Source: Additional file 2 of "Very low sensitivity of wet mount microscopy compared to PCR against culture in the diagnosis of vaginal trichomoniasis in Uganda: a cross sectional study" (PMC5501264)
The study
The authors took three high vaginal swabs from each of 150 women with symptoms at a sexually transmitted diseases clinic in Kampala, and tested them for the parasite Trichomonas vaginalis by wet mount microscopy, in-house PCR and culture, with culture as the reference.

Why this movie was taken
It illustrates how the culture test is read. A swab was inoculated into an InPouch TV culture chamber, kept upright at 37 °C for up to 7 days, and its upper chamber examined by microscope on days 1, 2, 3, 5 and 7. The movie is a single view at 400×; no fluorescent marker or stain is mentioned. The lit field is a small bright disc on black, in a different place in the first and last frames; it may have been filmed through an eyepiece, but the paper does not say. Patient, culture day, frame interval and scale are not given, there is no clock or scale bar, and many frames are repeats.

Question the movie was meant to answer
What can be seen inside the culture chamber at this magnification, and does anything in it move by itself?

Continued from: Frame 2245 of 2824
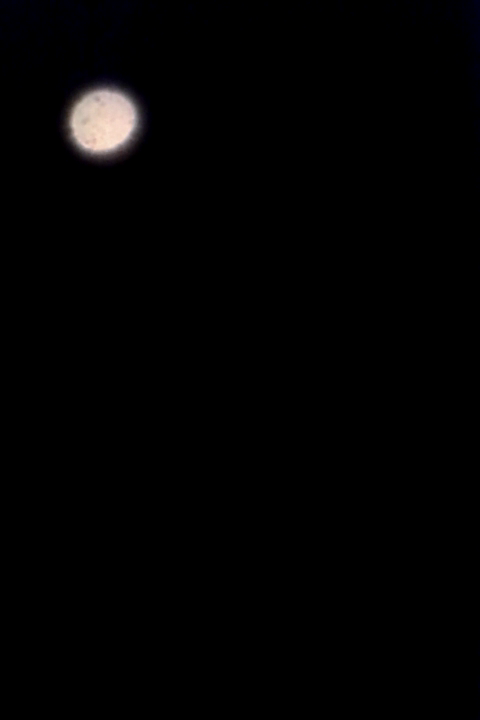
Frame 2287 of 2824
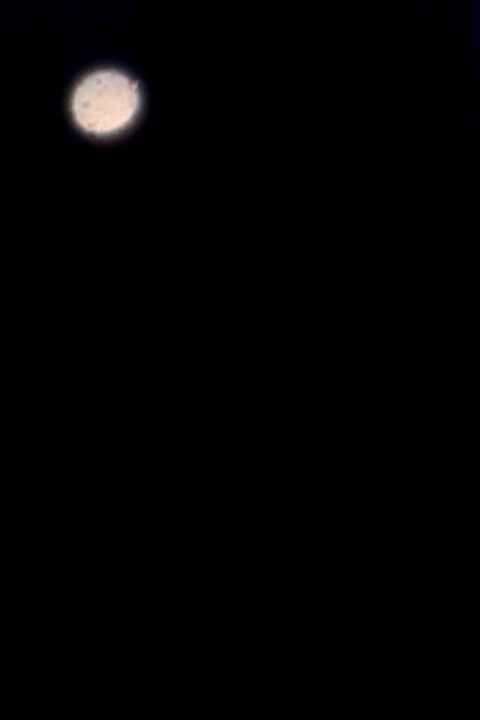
The chamber gains one visitor near the end of this stretch, a cell-like body carried along the upper-right edge of the field. No clear visitor shows from frame 2245 to 2271. At 2276 a rounded, ring-like body lies at the rim just right of the upper mark. At 2281 it is very bright and farther round, and at 2286 to 2287 it straddles the rim with bright and dark parts. This is most simply one cell in a single lane, moving rightward and downward like earlier visitors, while the upper and left marks held their places.

Its change from ring to bright to mixed could come from turning in the flow or changing depth, and at the end from the rim cutting across it. The direction is that of the general drift, so a swimming trichomonad is not needed to explain it, though one could be carried this way. The sightings show neither jerky turning nor flagella. The small mark below the upper mark stays essentially in place, so it is probably stuck material, or else dirt in the optics, and does not argue against flow.

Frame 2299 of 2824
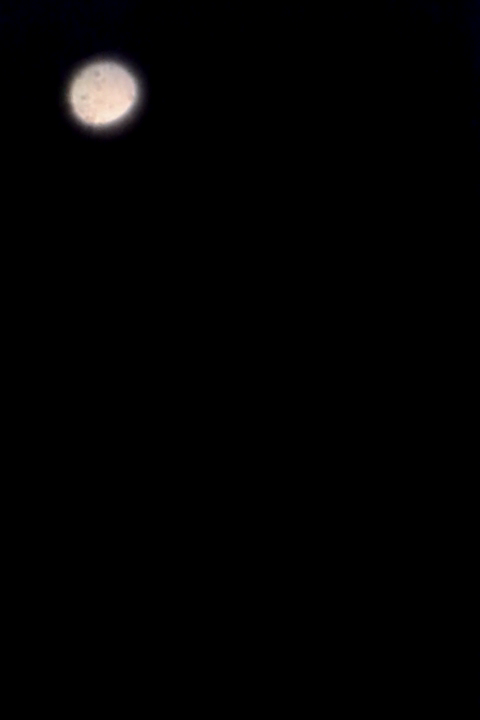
The visitor at the edge of the field leaves almost at once, as continued drift would make it do, and the chamber then goes quiet. The body with bright and dark parts that straddled the upper-right rim at frame 2287 has gone by 2291 and does not return through 2299. The upper and left marks keep their places, so a shift of the view is unlikely to have hidden it. It was already half across the rim and moving outward, so a small further step on the same course is enough. Its quick loss needs no burst of flagellar swimming.

The small mark below the upper one stays in place to 2299, again suggesting stuck material or dirt in the optics. The quiet after the departure means only that no further body is being carried through this plane for the moment. This interval adds nothing for self-driven movement.

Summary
The InPouch chamber keeps a vaginal swab sample in nutrient medium at 37 °C, where any *Trichomonas vaginalis* can multiply. From other work, this parasite alternates nearly straight swimming with abrupt large reorientations (PMC8630684), while white and epithelial cells cannot swim. The chamber held two kinds of material. The upper, left and lower-left marks kept nearly the same arrangement to about frame 2340, so they are settled cells, debris or dirt in the optics. Other bodies, bright, dark or blurred, crossed the field in bursts, and many could be followed from rim to rim (201 to 216, 651 to 666, 1076 to 1096, 1396 to 1416). All moved rightward and downward, mostly by about a fifth to a quarter of the field's width every five frames, and none reversed. More bodies crossed at 2316 to 2346. The lit field was then cut off and dark at 2356 to 2376. A second field, with different fixed marks, followed from about 2391. There two bodies crossed at 2441 to 2491 and a bright one at 2596 to 2621, in much the same direction but about half as fast relative to the field. After that only faint shading was seen.

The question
At this magnification the chamber shows fixed marks, faint grains and travelling cell-like bodies, about an eighth to a sixth of the field wide. Some are rounded and outlined (636, 1386), one tapered (846) and one elongated and rotating (921 to 931). They do move relative to the marks, but nothing was shown to move by itself. Clear bodies share one direction and nearly one speed, in focus or blurred, in the first field for more than 2000 frames. That is what fluid flow, or a pouch slowly sliding past dirt in the optics, would produce; trichomonads steering separately would spread in all directions. Parasites could be among the bodies carried, and weak swimming on top of the drift could be missed. No flagella, turning back or abrupt change of course were seen, and without a scale parasites cannot be told from white cells. I would leave this culture uncalled on the movie alone.

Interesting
1. The drift kept its direction into the second field but was slower there. Flow from tilt, warmth or settling could weaken after the pouch was handled, or that field could lie at another depth or be shown at another scale. My confidence in drift is high, in its cause low. Inert beads, filmed with a scale and with the stage locked, would separate flow from pouch movement and reveal any cell that outruns it.

2. Some bodies changed from dark to very bright as they crossed (466 to 481, 1396 to 1416, 2461 to 2481). They could be rotating in shear, rising or sinking through focus, or beating their flagella while carried. My confidence in any one is low. High-speed phase contrast, comparing live with immobilised parasites in the same flow, would test this.

3. Dark and bright bodies travelled as close pairs for a whole crossing (436 to 446, 1011 to 1026). They could be attached cells, possibly a dividing pair, or neighbours in one stream. My confidence in attachment is low and in division very low. Focus stacks with a DNA stain for paired nuclei would separate these.

